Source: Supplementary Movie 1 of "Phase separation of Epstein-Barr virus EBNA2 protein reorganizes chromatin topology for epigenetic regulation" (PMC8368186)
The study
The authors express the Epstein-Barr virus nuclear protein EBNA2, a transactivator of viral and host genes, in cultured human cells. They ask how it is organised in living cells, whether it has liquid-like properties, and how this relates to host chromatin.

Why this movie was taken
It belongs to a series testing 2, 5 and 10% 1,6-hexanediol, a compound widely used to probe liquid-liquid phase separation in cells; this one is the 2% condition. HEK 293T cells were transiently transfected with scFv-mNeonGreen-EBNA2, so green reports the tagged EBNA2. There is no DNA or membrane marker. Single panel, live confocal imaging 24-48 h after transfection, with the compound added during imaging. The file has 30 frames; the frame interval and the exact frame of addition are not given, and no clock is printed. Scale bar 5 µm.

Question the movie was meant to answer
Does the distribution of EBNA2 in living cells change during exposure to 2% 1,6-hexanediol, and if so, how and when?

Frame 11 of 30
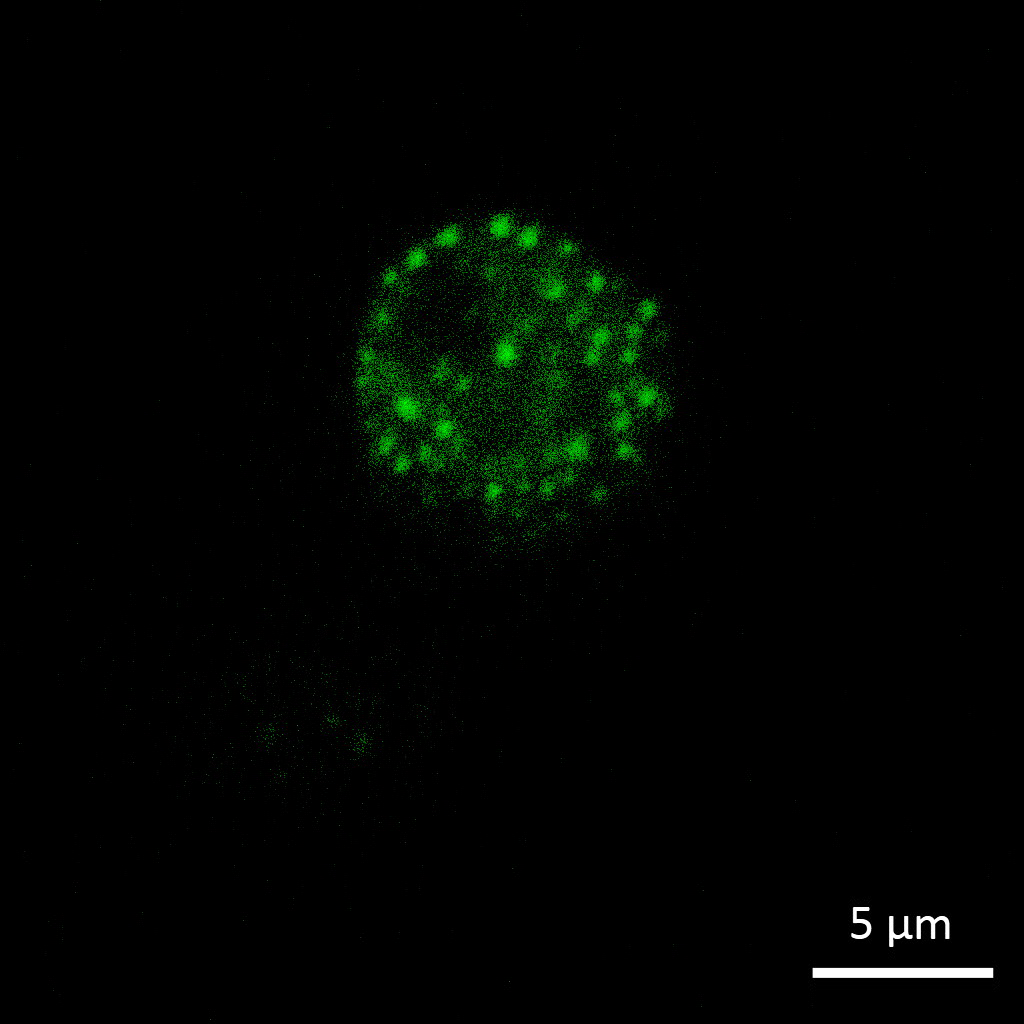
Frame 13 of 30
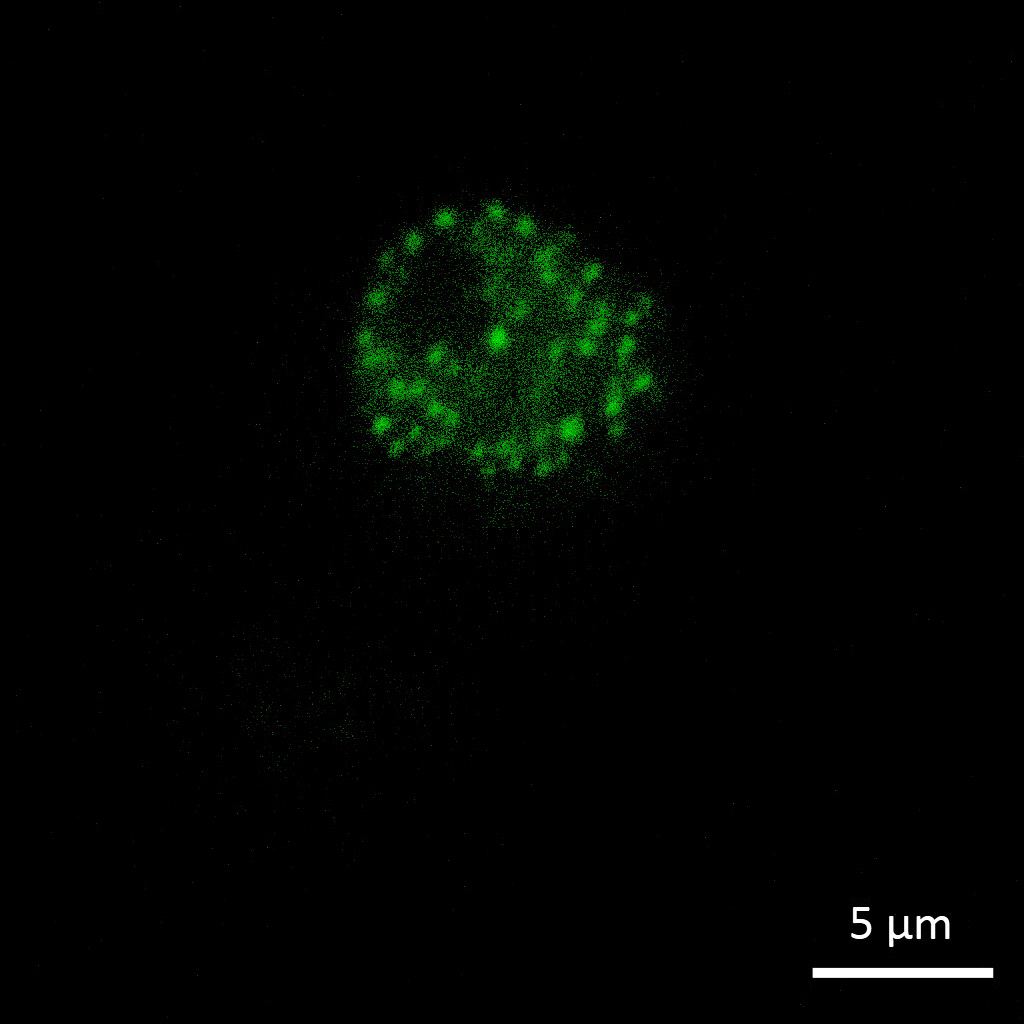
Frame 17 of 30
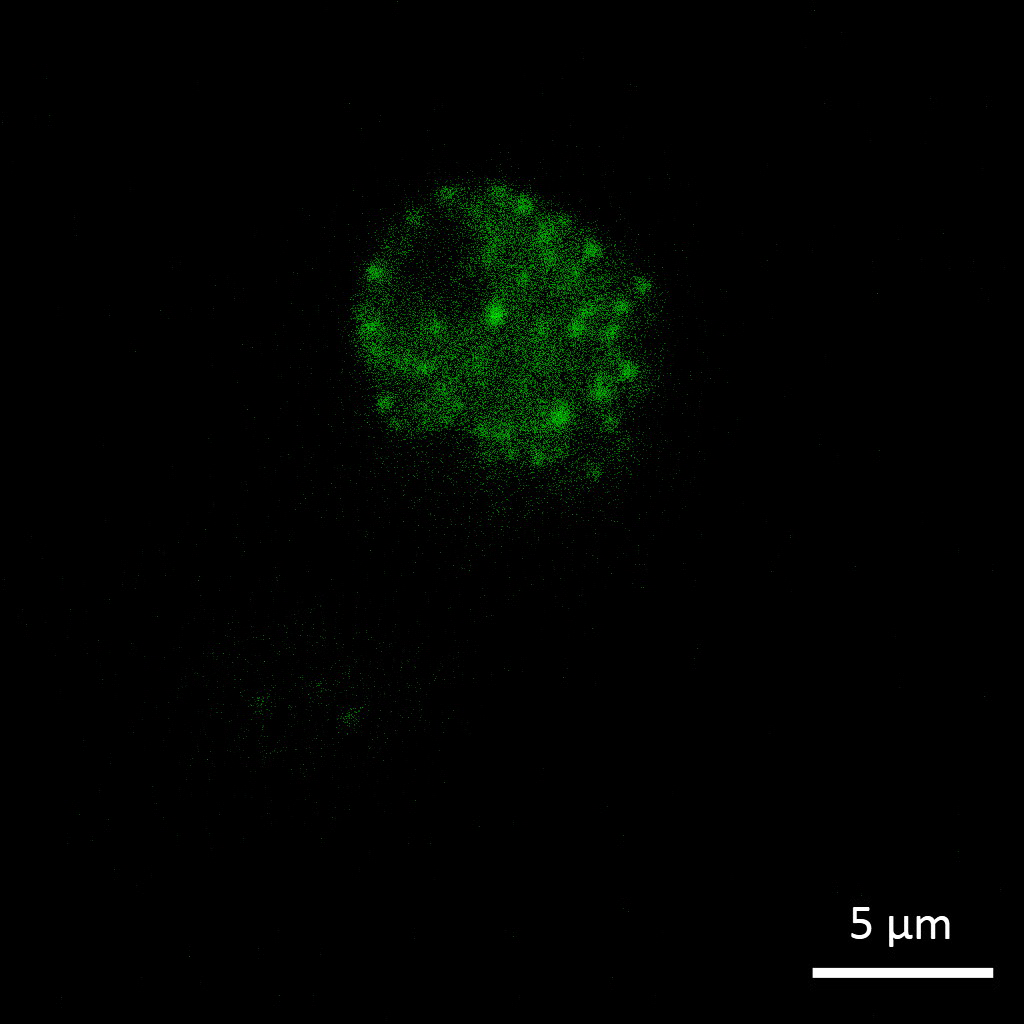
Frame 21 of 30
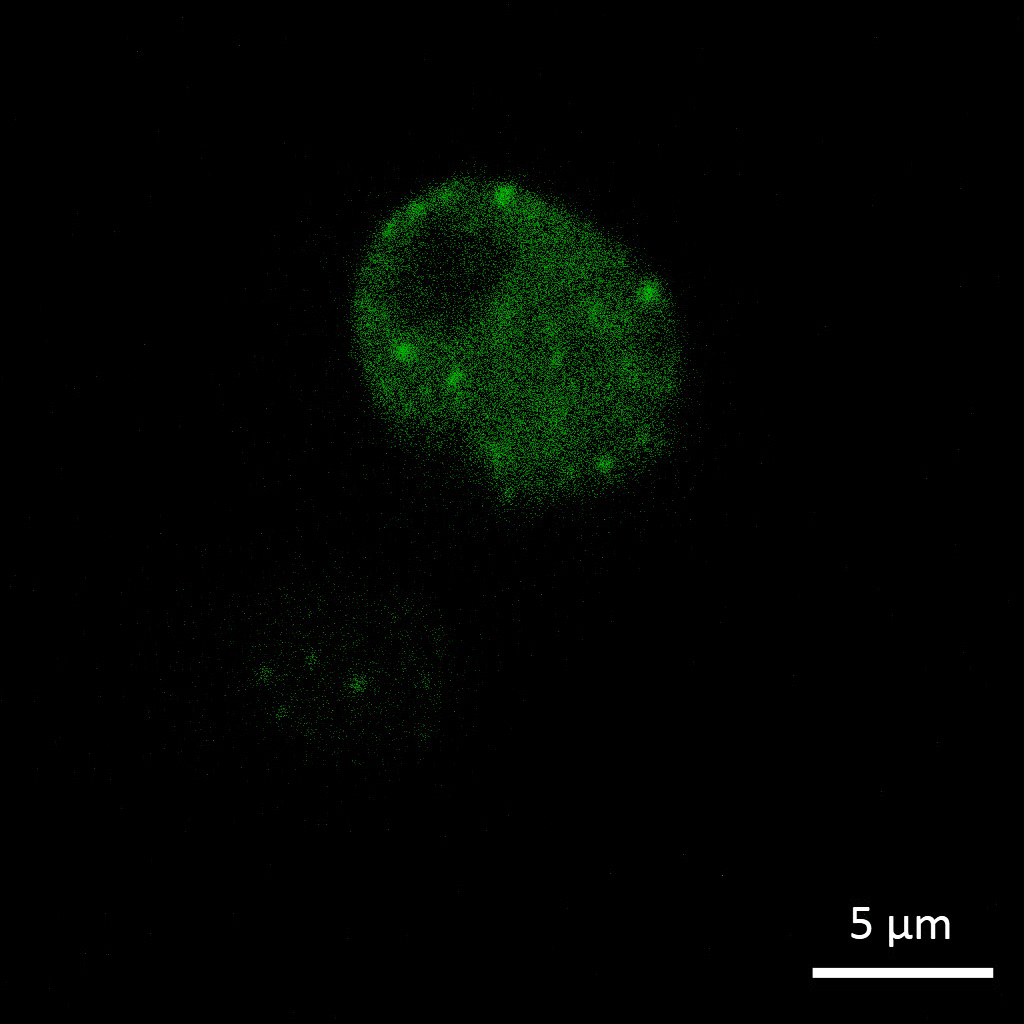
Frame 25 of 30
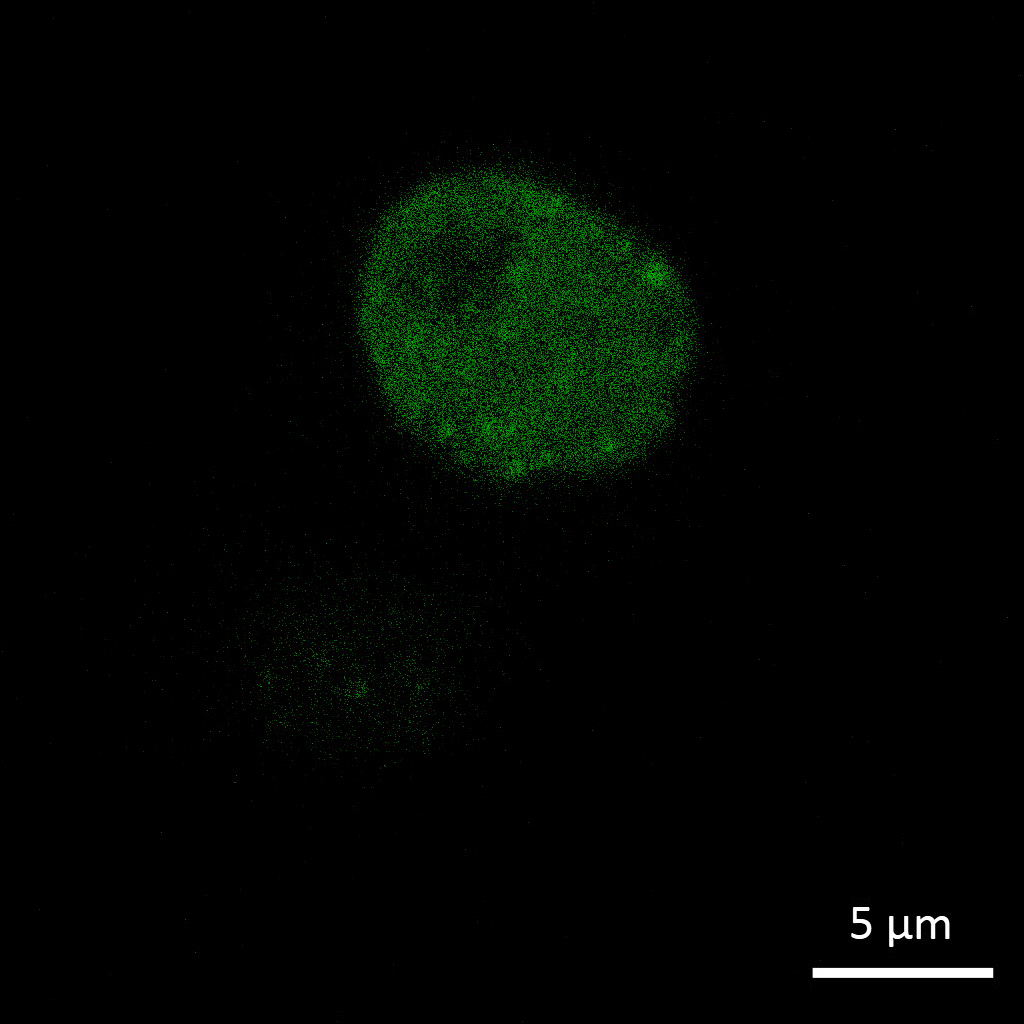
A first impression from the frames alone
Gradual, near-complete shift of EBNA2 from foci to nucleoplasm at the lowest hexanediol dose. Seen: frame 14 holds dozens of foci, frame 17 fewer over a fuller diffuse pool, frame 21 about ten, and frame 25 a handful. The plane re-crosses levels already imaged at frames 8-10 (same dark zone, left interior pair and upper right rim focus), so defocus alone does not explain the loss. Signal stays nuclear and does not fall. Inference: the contacts holding most EBNA2 are weak, so 2% may be enough to undo the foci. Hexanediol may also act indirectly through chromatin or enzymes.

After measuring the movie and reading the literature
Weak hexanediol slowly dissolves viral protein spots
During a low dose (2%) of 1,6-hexanediol, spots of the viral protein EBNA2 in the two filmed human cell nuclei faded into an even glow, a result the authors already plot as a dose-by-time curve.

What cannot be tested comes first. The file has no vehicle movie, stack, washout or marked addition frame. It therefore shows that the foci disappear, but not why.

What is seen: in the bright nucleus, EBNA2 sits in dozens of compact foci holding 36-41% of the nuclear signal up to about frame 14. Clear foci then fall from 42 to 30, 11 and 6 at frames 17, 21 and 25, and the share of signal in foci falls to 0.09, ending at 0.05-0.07. The level between foci rises from 31 to 42 while the nuclear mean holds at 43-48. EBNA2 is spreading within the nucleus rather than bleaching. The first reader's counts and timing are right. In the dim second nucleus the share falls from 0.52-0.58 to 0.25 and then 0.11 at similar section area, so the loss is in 2 of 2 nuclei, the second with weaker evidence.

Some measurements cut the other way. The dim nucleus keeps its low-threshold spot count, counts wobble from frame to frame, and one rim focus dims and rebrightens as the plane moves. Focus did shift: the section shrank by about a third and recovered. Blurring frame 10 by 8 pixels lowers the clear count to 14, so blur could in principle imitate part of the loss. It is not the main cause. The share stayed flat through the outward excursion (r=0.07 with area over frames 1-14), area-matched frames differ two- to threefold (0.41 against 0.17 at frames 10 and 20), and the nuclear edge is nearly as sharp at frame 25 as at frame 10. Frames 19-23 resemble frame 10 best among frames up to 12, and three landmark foci fade in place. Plane matching is poor after frame 24.

The 5% and 10% movies repeat the loss in one nucleus each, to no clear foci. Frame intervals are unknown, so rates cannot be strictly compared.

Hexanediol is the likely cause, mainly because the paper's vehicle counts and PBS image keep their puncta. Whether it weakens EBNA2's own contacts or acts through enzymes or chromatin is untested here, so the reader's interpretation is partly supported.

It is not new. The legend and text say so, Fig. 2e plots surviving puncta at 2, 5 and 10% over 90 s with about 30% left at 2%, and Fig. 4d shows the 20 min endpoint. PMC7898662 and PMC8369800 report loss of other nuclear foci at 1.5-2.5%. What remains is a quality check: the protein spreads within the nucleus, and drift does not explain the loss.

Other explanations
1. Focus drift or movement: real, and it changes which foci are seen. For: softening of the edge at f20-22, the rebrightening rim focus, the blur simulation. Against: share is flat through the outward excursion f1-14, area-matched pairs differ two- to threefold, landmarks fade in place, the level between foci rises, edge sharpness is back by f25. About 4% as main cause.
2. Bleaching: bright nucleus mean steady and level between foci rising. The dim nucleus mean is a little lower late, but defocus is confounded there. About 1%.
3. Gain or display scaling: no saturation, steady mean. About 1%.
4. Medium exchange or osmotic effect: medium was replaced, which may explain the focus jolt. Paper's vehicle and PBS controls keep puncta, but there is no vehicle movie. About 5%.
5. Indirect hexanediol action, through kinases and phosphatases (from 1%) or chromatin: not separable here; about 35% as a main contributor given that the compound is the cause.

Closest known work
PMC8368186 (source, opened): same movie, same claim, dose-time count curve; left over is only the signal-share measurement and the focus check. PMC7898662 (opened, passages): nearest other paper; MED14 foci 6.14 to 0.71 per cell at 2.5%, coilin and RPB1 also fall with dose; other proteins and cells. PMC8369800 (opened, passages): 1.5% for 2 min lowers puncta counts of nuclear condensate proteins in mouse stem cells, with reaggregation on long exposure; not EBNA2. PMC7948595 (opened, passages): kinases and phosphatases impaired from 1%; cites 1% for 2 h removing EBNA2 and EBNALP from super-enhancers; bears on the indirect rival. PMC8351520 (opened, passages): 0.5% for 2 h in EBNA2 cells, splicing readout. Nothing biological is left as new.

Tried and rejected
Defocus as sole cause (area-matched pairs, excursion control, blur simulation, edge sharpness, landmark foci); noise spots as the residue (null simulation 0 of 5); bleaching; saturation; repeated frames (minimum consecutive difference 3.27). In the first version I left out the dim nucleus; measured now, its foci share falls at similar area although its spot count does not. Backward tracking of the right focus of the pair jumped to its neighbour before f17 and was discarded. Frames were not converted to seconds: no interval is given.

